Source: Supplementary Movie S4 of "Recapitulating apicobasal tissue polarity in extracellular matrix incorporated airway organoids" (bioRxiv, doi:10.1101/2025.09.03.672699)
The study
The authors combine human bronchial epithelial cells with microparticles of decellularized human airway matrix to build organoids intended to have the apical, ciliated side facing outward, differentiate them for about three weeks, and test their cell types, movement and freezing.

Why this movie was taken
It belongs to a set (S4-S6) cited for the "swarm" assay, which tracks several organoids at once in a flat-bottom well, with or without 1 mM EHNA, a dynein ATPase inhibitor; matrix came from three donors. The file has no caption, so whether this well is control or EHNA-treated, and which donor, is unsure. Single-panel, label-free brightfield; the round dark objects are taken to be the organoids. Coloured lines are software tracks of individual organoids; the colours are not markers. Imaging was at 5 frames per second; the printed clock runs from 00:01 to 05:00 (min:s) over 300 frames, about 1 s per frame. The scale bar has no printed length (comparable figure panels use 500 µm).

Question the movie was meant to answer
Does each organoid change position over five minutes, and if so, how far and along what path?

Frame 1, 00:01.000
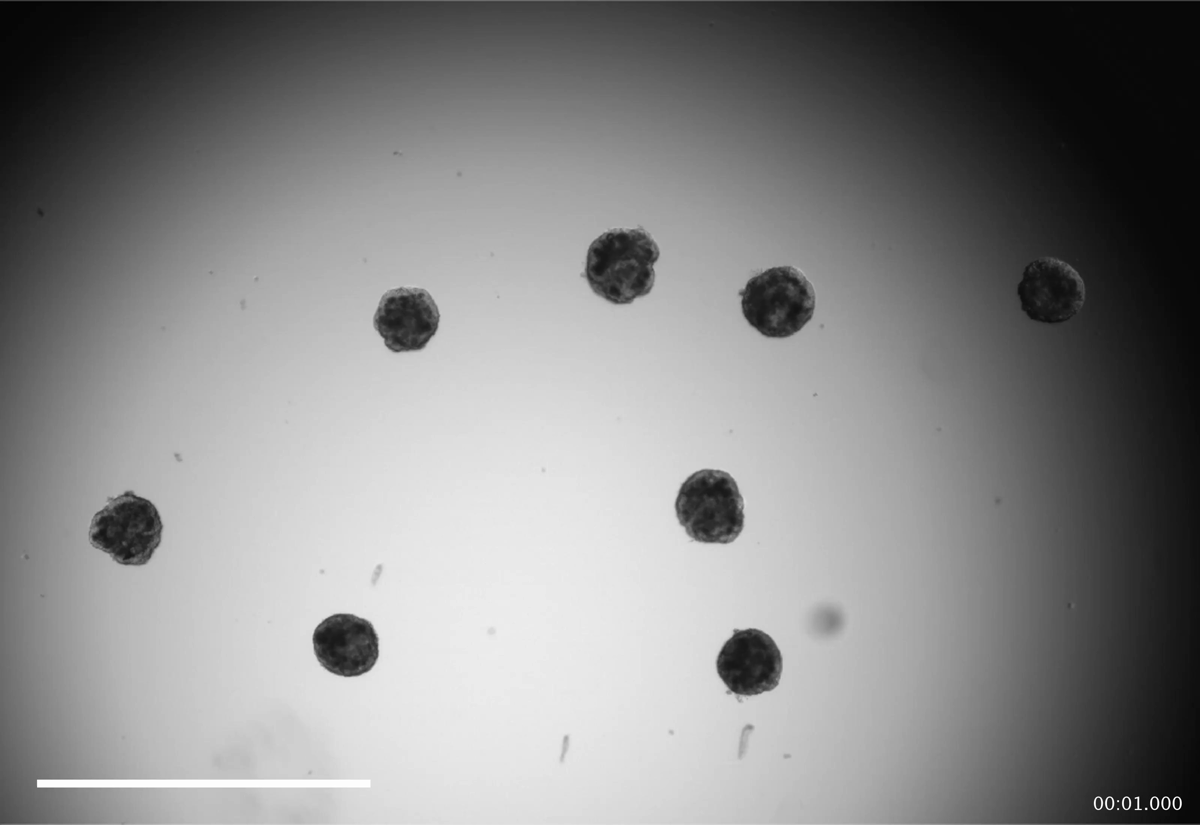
Eight organoids lie well apart in the well, each probably a ball of human bronchial epithelium built around airway-matrix particles. In brightfield their dense interiors look dark and mottled, consistent with packed cells and matrix, and several have a paler rim that may be the outer epithelial layer. Most are nearly round, but a few are lobed or notched, so any cilia may be unevenly spread around them. Each is about one-fifth of the scale bar across, roughly 100 µm if that bar is 500 µm.

In airway epithelium generally, multiciliated cells beat their apical cilia when axonemal dyneins use ATP to slide neighbouring microtubule doublets, and this moves fluid and mucus. If the apical side faces outward, the same beating pushes on the medium and can roll or propel a free organoid, with the direction depending on how ciliated patches are placed and aligned. EHNA would weaken that drive by inhibiting dynein ATPase, but whether this well received it is unknown.

This frame gives only starting positions: no tracks have been drawn, and cilia are too fine to see here. Separate paths for each organoid would favour self-propulsion, whereas a shared drift would suggest bulk flow. Staying still could mean inhibited, sparse or balanced beating, or adhesion to the well.

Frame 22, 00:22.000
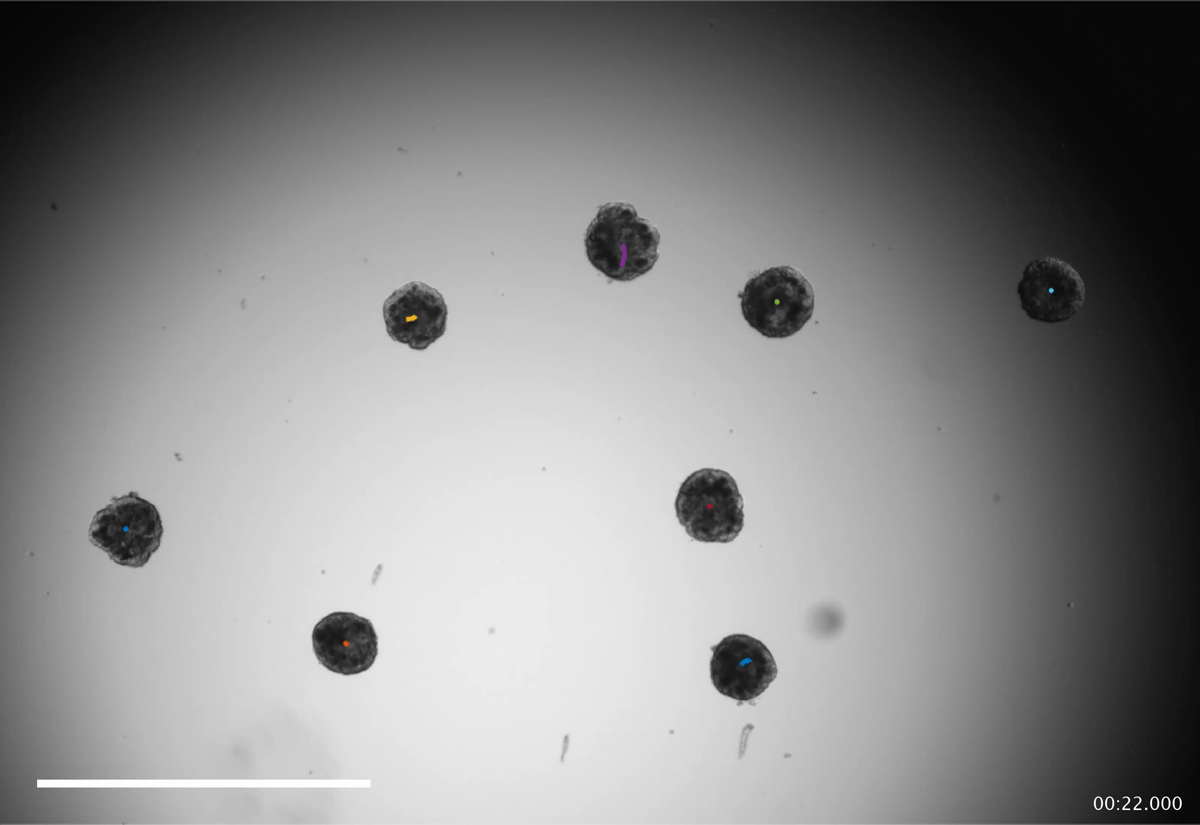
The organoids are behaving as individuals, and three already move and turn. The notched organoid at the top of the group travels steadily away from the others by about a third of its diameter (roughly 1.5 µm/s if the bar is 500 µm), while its notch swings nearly 60° counterclockwise, from its side toward its leading edge. The lowest organoid creeps less than half as far, curving round until it heads nearly the opposite way. The upper-left organoid shifts just as far toward the group's centre. The other five mostly hold position.

Such divergent paths argue against one uniform current. Off-centre or unevenly aligned ciliated patches would explain movement with turning, because unbalanced beating gives both net thrust and torque, though no cilia are resolved. Loose particles near the upper-left organoid drift the same way at similar speed, so flow may help carry it. Yet a lobe on its rim swings about 30° counterclockwise as its course bends by a similar amount, which a shared drift would not readily do, so part of its motion is probably its own. Balanced or weak beating, or adhesion, could hold the others. Treatment remains undecided.

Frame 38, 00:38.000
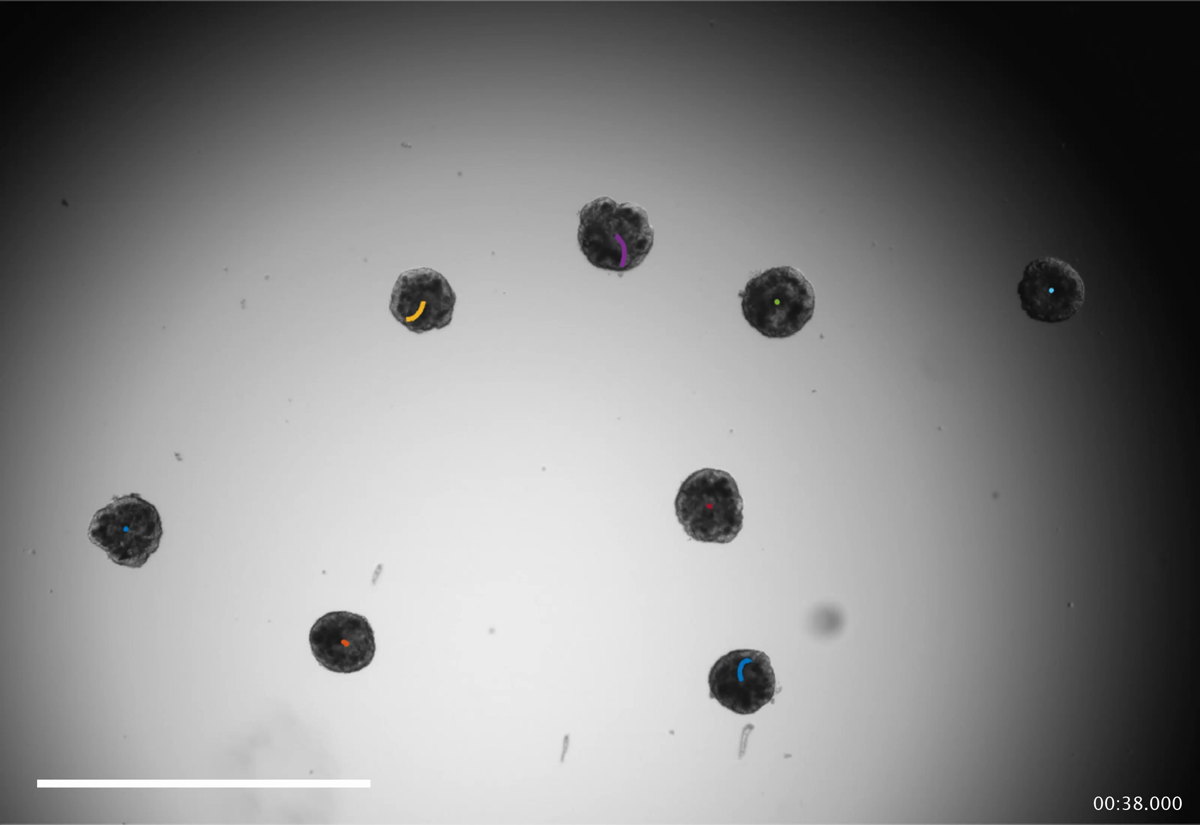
Three organoids are now steering along curved paths, while the other five almost stay put. The upper-left organoid swings from moving toward the group's centre to moving almost at right angles to that. The notched organoid bends its course and slows somewhat. The lowest organoid turns sharply and speeds up, so it no longer merely creeps. Each travels roughly 1–1.6 µm/s if the bar is 500 µm.

All three curve counterclockwise as viewed. The notch and the small projections on the lowest organoid's rim swing the same way, so these two bodies rotate as they travel. An off-centre or misaligned ciliated patch, fixed to the body, would do this by turning its thrust direction with it. The shared handedness could reflect similar beat alignment or a swirl in the medium, but three organoids are too few to tell.

The upper-left organoid's turn makes simple carriage by flow less likely, though some loose particles still drift. Adhesion or weak, balanced beating could hold the others.

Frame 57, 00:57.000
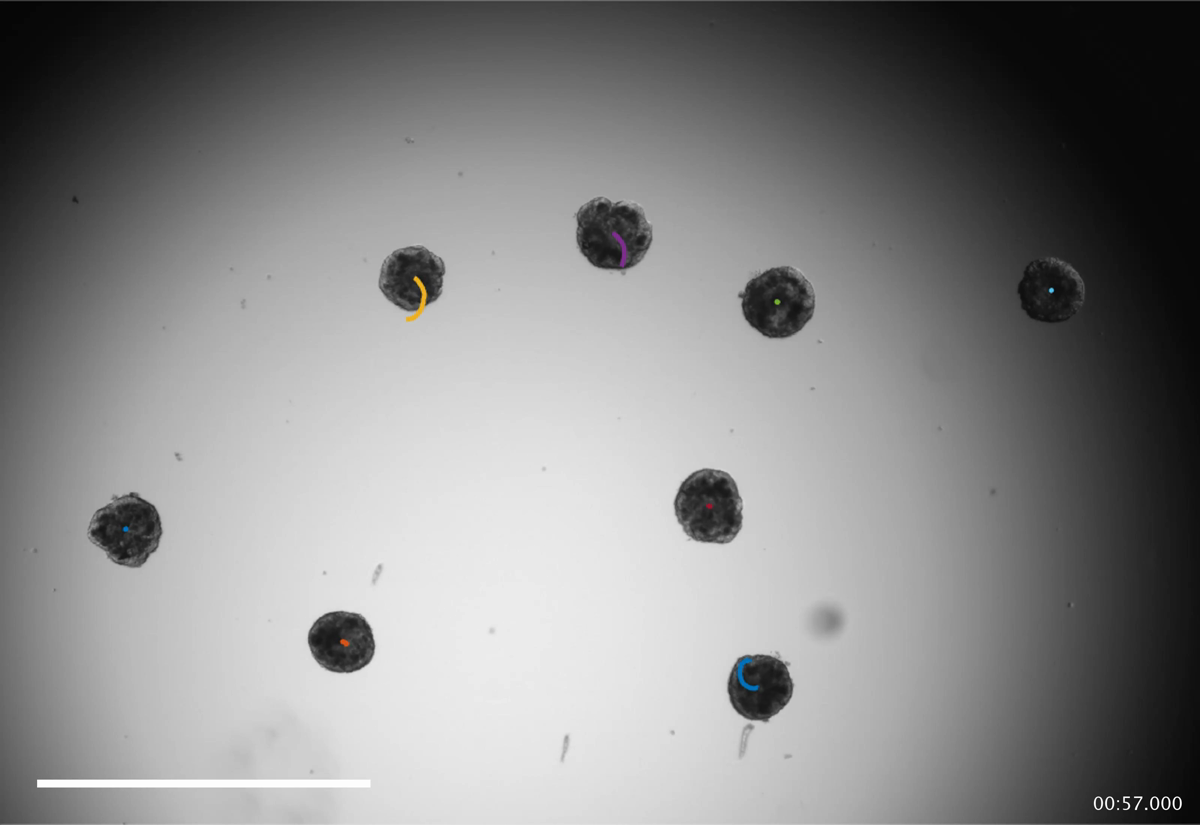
The organoids' propulsion now diverges further: two keep circling while the notched organoid nearly stalls. The lowest organoid swings through roughly a right angle at about 1.5 µm/s (if the bar is 500 µm), and its rim projections rotate counterclockwise by a similar amount, about 70°. That match supports a thrust direction fixed to the body, as expected if misaligned ciliated patches both push and twist it. The upper-left organoid also keeps curving counterclockwise, at nearly 2 µm/s.

Debris close to both travellers stays put, and a drifting particle beyond the upper-left organoid moves sideways the opposite way. Some debris may be stuck to the floor, but this weakens the swirling-medium explanation.

The notched organoid advances only about 2% of the bar's length or less. It may have snagged on the well floor, or tilted so that its cilia push partly vertically; fading beat is also possible. The other five remain nearly still, and treatment is still undecided.

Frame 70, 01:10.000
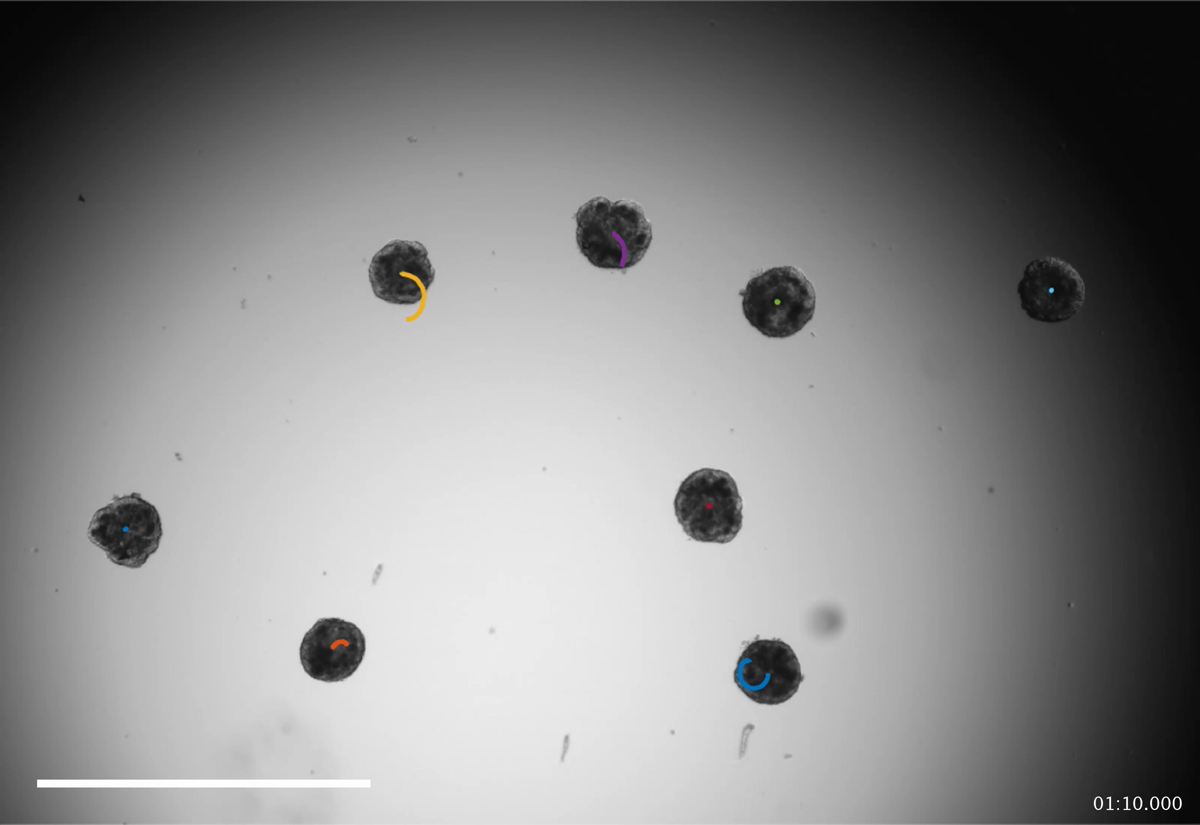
A fourth organoid has begun to swim. The lower-left one, which had barely crept until now, moves off along a tight counterclockwise arc at roughly 1.5 µm/s (if the bar is 500 µm), and its mottled interior and slightly oval outline turn about 55° the same way. It keeps the same face toward the viewer, so it probably did not tilt into motion. Release from weak contact with the floor, or a rise in beating, is more plausible.

The lowest organoid turns from sideways travel toward the group's centre, at about 2.1 µm/s, and its body spins nearly 70° the same way. This again fits thrust fixed to a rotating body. The upper-left organoid slows and almost stops in the last few seconds, and its spin slows too. The notched one stays stalled.

All four organoids that have travelled turn counterclockwise as viewed. That could reflect a shared beat alignment or a floor effect here, but companion wells of this study contain organoids circling steadily in either direction, so it is not a general rule and four could agree by chance. The other four hold position, and treatment remains undecided.

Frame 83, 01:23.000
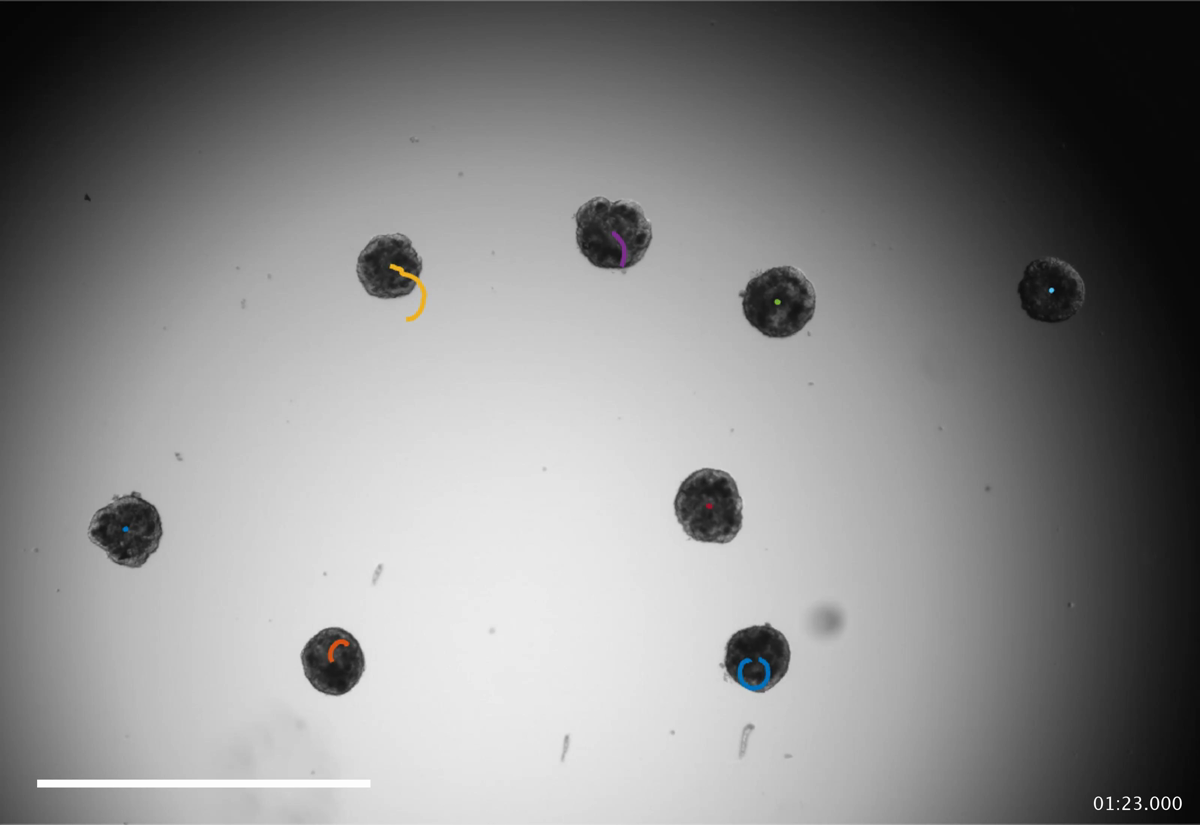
The lowest organoid's steady push and twist now bring it almost back to where it started. It swims at about 2.2 µm/s (if the bar is 500 µm), and its rim projections swing about 80° counterclockwise, further support for thrust fixed to a rotating body. Its loop is narrower than the organoid itself, so sustained propulsion yields little net travel, and net distance alone would understate its activity.

The lower-left organoid also keeps arcing counterclockwise, at roughly 1.4 µm/s, its body turning nearly 60° with its course. The upper-left organoid pauses for several seconds, slips only a few micrometres sideways, then moves off at about 2 µm/s on nearly the heading it had before. The small jog in its path is therefore no lasting change of course. Its body makes only a slight further counterclockwise turn, so both push and twist lapsed together during the pause and the push returned more strongly. Brief floor contact could do this; a lull in beating is also possible. A particle beyond it still drifts the opposite way.

The notched organoid stays stalled and the other four hold position. Treatment remains undecided.

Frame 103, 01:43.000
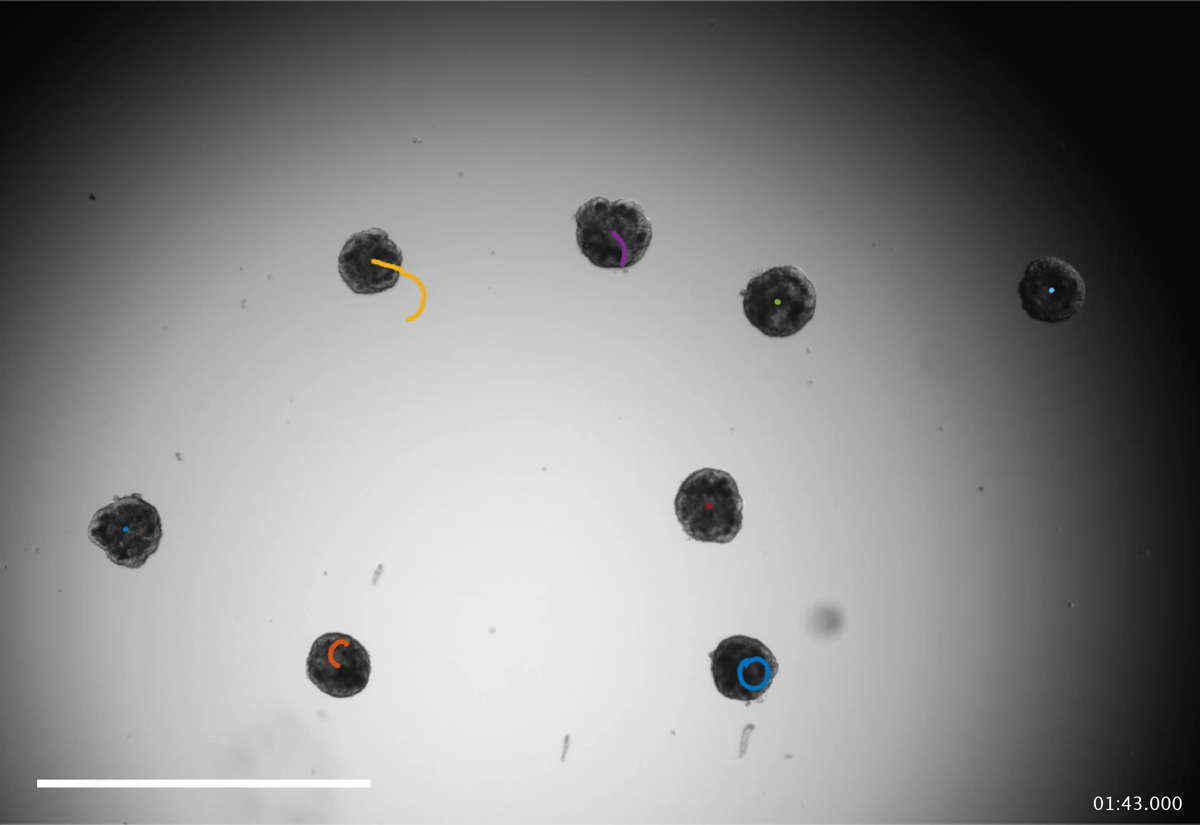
Two organoids keep swimming while a third loses its drive. The lowest organoid closes its loop and begins retracing its far side. Its rim projections turn about 80° counterclockwise in 20 s, so a full spin would take roughly 90 s, about the time the loop needed. Matching spin and orbit is what a thrust direction fixed to a steadily rotating body predicts, and the repeated path suggests stable ciliated patches, though no cilia are resolved. Both its travel and its spin are slower than before.

The upper-left organoid pauses again for a few seconds, then runs nearly straight at about 2 µm/s (if the bar is 500 µm), its body turning less than 10°. Nearby debris drifts the opposite way, favouring self-propulsion. A straight run with almost no spin shows that its thrust can act with little torque.

The lower-left organoid turns a further 30° counterclockwise, then almost stops after about 10 s. Its spin dies away with its travel while the same face stays uppermost, so floor contact or weaker beating explains the stop better than a tilt. The notched organoid and the other four stay put; treatment remains undecided.

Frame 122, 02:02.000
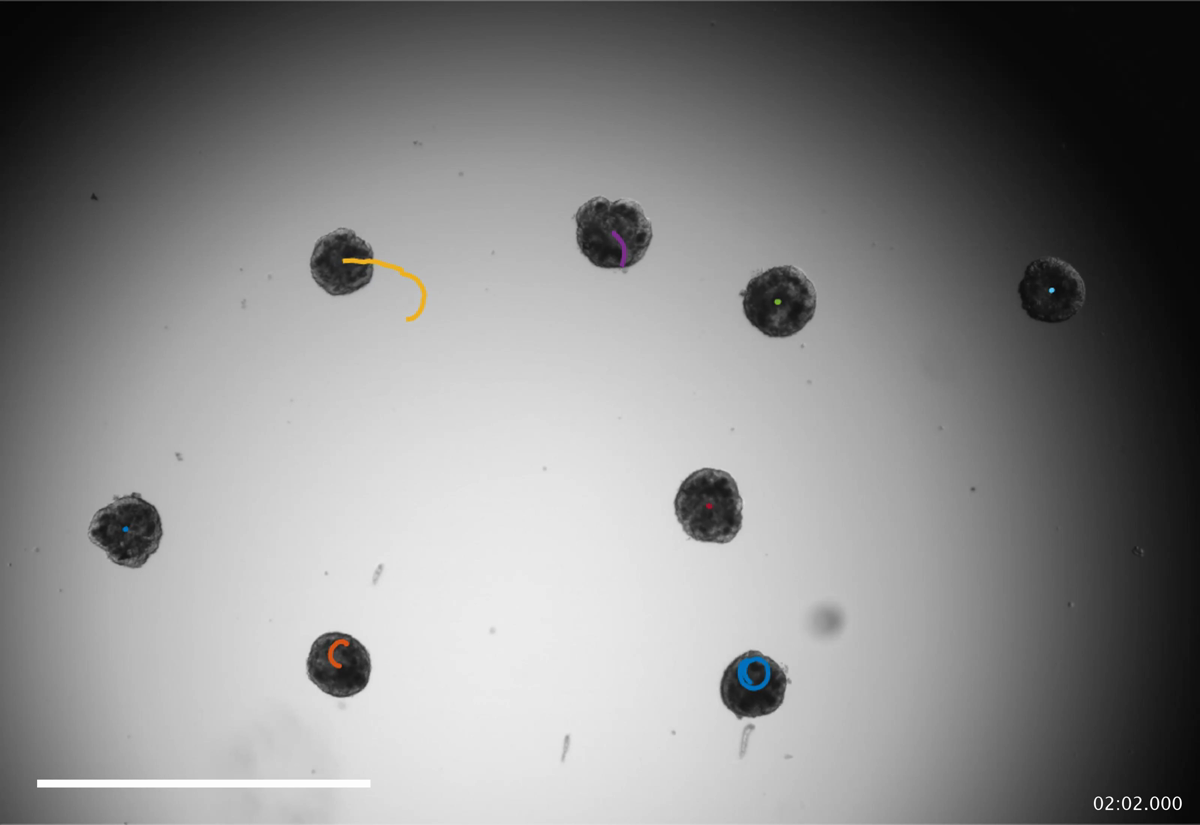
Propulsion now persists in only two organoids, which show two outcomes of the same motor: looping and cruising. The lowest swims through about another quarter-turn of its orbit, and its rim projections swing counterclockwise by roughly 90°. This second lap nearly overlays the first. Such repeatability fits thrust and torque fixed to a stable pattern of ciliated patches, whereas random floor contacts should scatter the path.

The upper-left organoid makes more net progress, running steadily at about 2.2 µm/s (if the bar is 500 µm) along a nearly straight line that bends slightly counterclockwise. Its thrust probably now acts with little twist, or its spin axis has tilted. Debris just ahead stays put, further support for self-propulsion. Some particles on the far side drift slowly while organoids there hold position, so weak local flow exists but does not carry those bodies.

The lower-left organoid remains stalled like the notched one, and the other four do not travel. Adhesion or weak or balanced beating remains possible, and treatment undecided.

